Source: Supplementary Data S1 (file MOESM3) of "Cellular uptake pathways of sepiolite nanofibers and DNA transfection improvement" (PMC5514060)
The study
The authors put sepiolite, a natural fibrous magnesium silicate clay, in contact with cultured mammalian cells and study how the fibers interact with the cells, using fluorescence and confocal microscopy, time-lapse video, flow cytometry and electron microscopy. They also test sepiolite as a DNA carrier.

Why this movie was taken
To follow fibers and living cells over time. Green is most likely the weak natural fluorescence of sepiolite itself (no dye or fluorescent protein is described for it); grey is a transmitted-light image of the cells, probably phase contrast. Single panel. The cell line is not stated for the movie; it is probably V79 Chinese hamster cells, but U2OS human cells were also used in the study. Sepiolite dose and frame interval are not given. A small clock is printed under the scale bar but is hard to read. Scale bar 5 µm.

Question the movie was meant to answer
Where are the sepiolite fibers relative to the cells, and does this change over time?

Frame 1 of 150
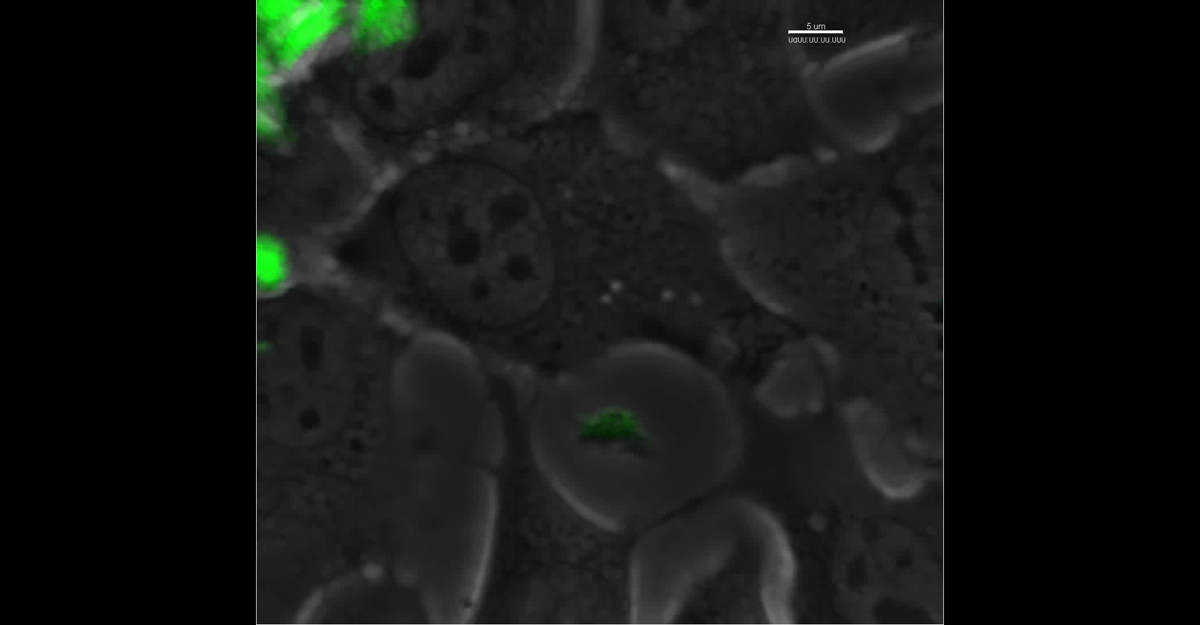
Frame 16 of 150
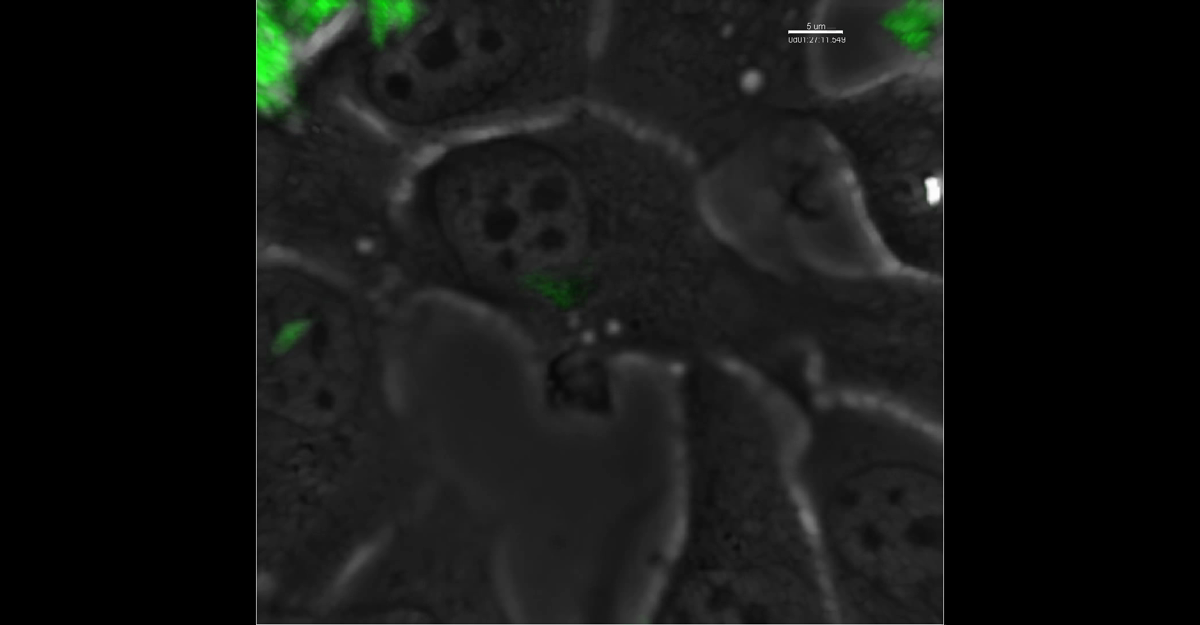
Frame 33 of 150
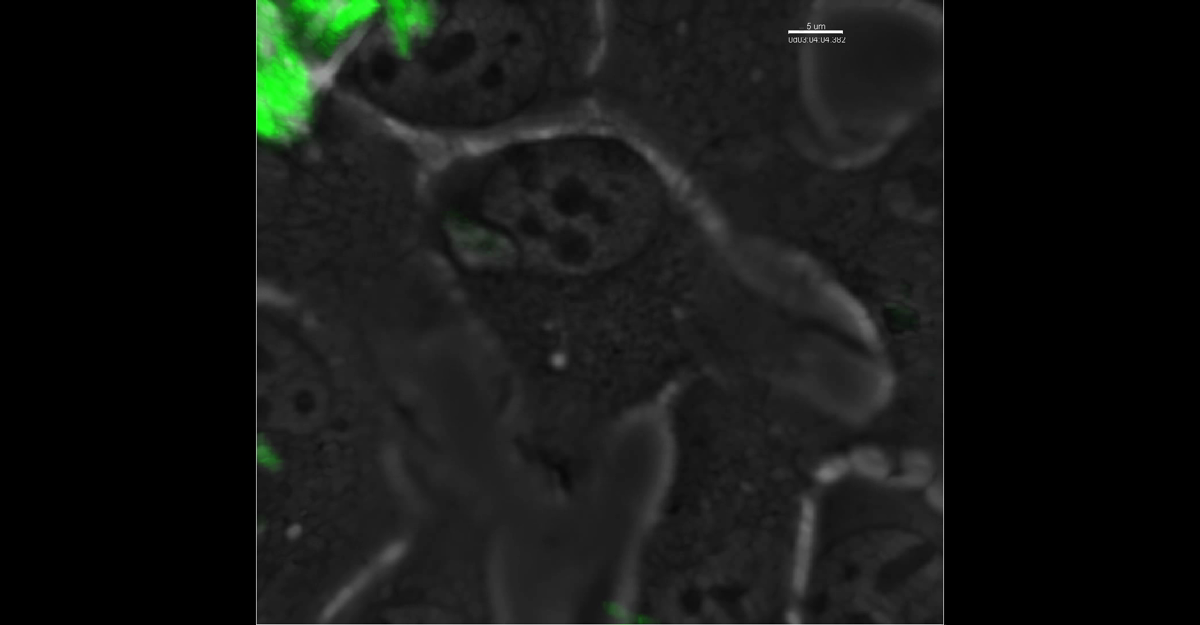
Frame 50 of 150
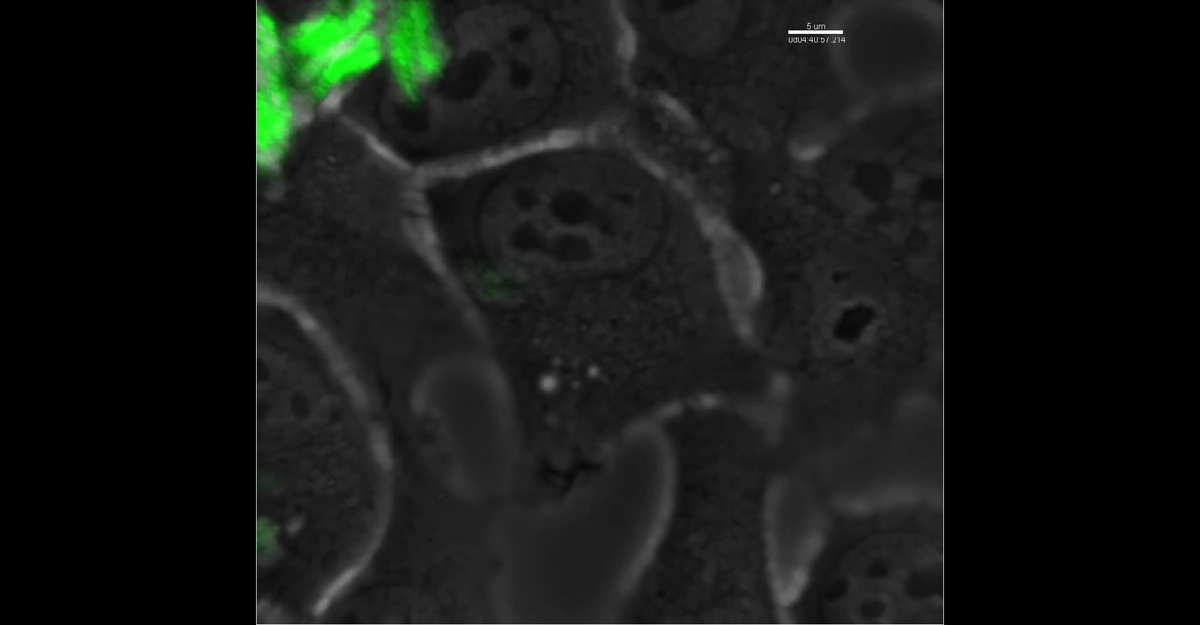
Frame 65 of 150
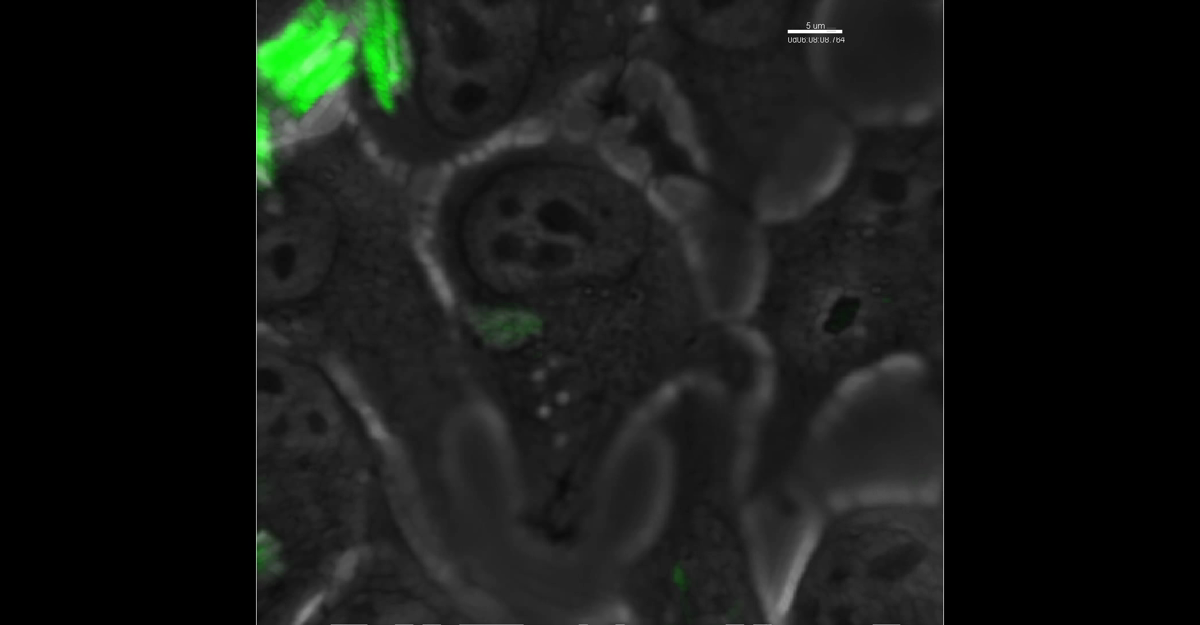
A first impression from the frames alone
A retracting cytoplasmic strand may have towed the clay aggregate into the central cell. Seen: the ragged aggregate lies in the gap in frames 1-9. By frame 9 a thin dark strand running down from the central cell's margin passes at or through it. By frame 13 most of that strand has gone, the gap is one opening with a notch, and a compact bright particle sits at the notch where the strand was rooted. By frames 16-18 a fluorescent patch overlaps the lower nuclear edge. Known: filopodia and retraction fibers can pull bound particles toward a cell. Inference: the strand may have hauled the clay in, so capture would be a by-product of edge withdrawal rather than of a ruffle closing over it. The transfer falls between sampled frames, so identity is not proven.

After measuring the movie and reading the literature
Clay entered a cell; strand towing not supported
In the one uptake event examined, a clay clump touched a thin strand between two cells and was inside one of them within about 20 minutes, but a faint line in the strand's place was still there once the clay had reached the cell edge, so hauling by a retracting strand is not supported.

Limits first. This is one event, in one cell, with one image every 9 min 41 s (61 of 149 frame pairs are duplicates). Nothing was recorded between clay in the gap (frame 11), at the margin (frame 13) and by the nucleus (frame 14). What pulled it was not seen.

The uptake itself is clear. After about an hour nearly still, the clay moved 7.4 um, then 3.9 um. The gap emptied, no other in-plane clay lay within about 26 um, and green totals in frames 9, 14 and 16 agree, though they fell in frame 11 and rose in frame 13. It is probably one aggregate, not proven.

Contact is also real in projection. A strand drifted sideways and met the clay's left edge by frames 9-11.

Towing by retraction is not supported. A faint straight line still joins the notch to the strand's base in frame 13, when the clay is already at the margin: path score 1.14 against nulls of 0.43-0.77, best column of the gap and darker in 9 of 9 bands. Caution is needed: the line is only a few grey levels deep, the strip test missed the slanted strand in frames 9 and 11, and a dark patch in frame 14 also scored 9 of 9 bands. Directions also disagree with towing. A knob (frames 4-6) and the base (frames 9-13) moved toward the lower cell, although in frame 14 a dark branch extends up again. The central cell's edge then advanced in a dark ruffled tongue over the clay's former place, rather than withdrawing. Against my reading, the strand is undetected by frame 14, so a late role in the second step is not excluded.

In 0 of 3 other movies was towing seen. In MOESM2 one large crystal entered without a strand over a similar distance in about 20 minutes. In MOESM5 clay on a strand ended at the neighbour, not the strand's owner. MOESM4 has one ambiguous bridge case.

The best account is active uptake at the margin (about 0.7), followed by enclosure in a compartment indenting the nucleus. By file order, the supplement labels this movie endocytosis with a visible endosome; Fig 4 shows invagination and protrusions. The strand is not mentioned in what I read. Particle transport along thin protrusions is known, as is filopodial contact followed by lamellipodial pick-up. What remains is a single contact of untested meaning. Imaging every few seconds in three dimensions with a membrane marker would decide it.

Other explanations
1. Towing by strand retraction (reader's claim). For: contact in frames 9-11, entry at the strand root, strand undetected by frame 14. Against: faint line still extended at frame 13 when the clay is already at the margin; knob and base go the other way; margin advances afterwards. A second fibre retracting between samples is not excluded. About 0.08.
2. Transport along a persisting strand. For: contact; lateral shift to the root; net speed at least 0.76 um/min, within reach of the 2.2 um/min reported for virus on filopodia and retraction fibres. Against: no frame shows clay partway; cargo is about 5 um long. About 0.12.
3. A ruffle reached out and withdrew between frames 11 and 13. For: the later protrusion reaches that distance. Against: not seen before entry. A form of the best explanation.
4. A different particle came from another focal plane. For: one plane, sparse sampling, green fell to 8k in frame 11 and rose to 44k in frame 13. Against: the gap empties at the same time, sums in frames 9, 14 and 16 agree, no in-plane source within about 26 um. About 0.1.
5. Drift or focus. Whole-frame shift is 8.6 px at 11 to 13 and at most 2.5 px otherwise, too small for the 80 px move. Focus change could dim the strand, so its fading does not prove retraction.

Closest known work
Nearest for the event: PMC5514060 (source; passages opened; supplement): uptake attributed to endocytosis; no strand described.
Nearest for the strand idea: PMC2518865 (passages opened): virus particles on HeLa filopodia and retraction fibres move to the cell body at 2.2 um/min with actin retrograde flow, stopped by blebbistatin. Same: bound cargo on a thin protrusion. Differs: 55 nm cargo, fibre persists, seconds-scale tracking.
PMC3791455 (passages opened): macrophage filopodia hook bacteria, retraction is not sufficient, a lamellipodium picks them up. Same: thin-process contact then protrusion. Differs: professional phagocyte, adherent bacteria.
PMC5093858 (passages opened): earlier sepiolite DNA-transfer paper; nothing on uptake dynamics in the passages returned.
PMC6427835 (search result only, a check, not opened): microglial filopodia and lamellipodia retract with myelin debris.
What is left as new: only a contact, in projection, between one clay aggregate and one cell-cell strand 10-20 min before entry; its causal role is untested.

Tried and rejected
Cell-margin tracing by texture was noisy; only notch columns in frames 14-19, which agree with the pictures, were used. Strand-score nulls in frames 6-7 contain debris (up to 2.96) and were not relied on. The vertical-strip test was added as an artefact check; it supports the frame 13 line but fails on slanted strands and gives 1.58 on a dark patch in frame 14, so it is not decisive. Nucleus registration was unreliable. Green threshold 15 misses the frame 11 aggregate. MOESM4 frames 62-82: bead dims on the bridge at 66-69 and a clay object is at the neighbour's margin from frame 70, bridge intact; suggestive of guidance, identity uncertain. MOESM5 frames 121-136: strand-borne clay goes to the lower cell, which ruffles.

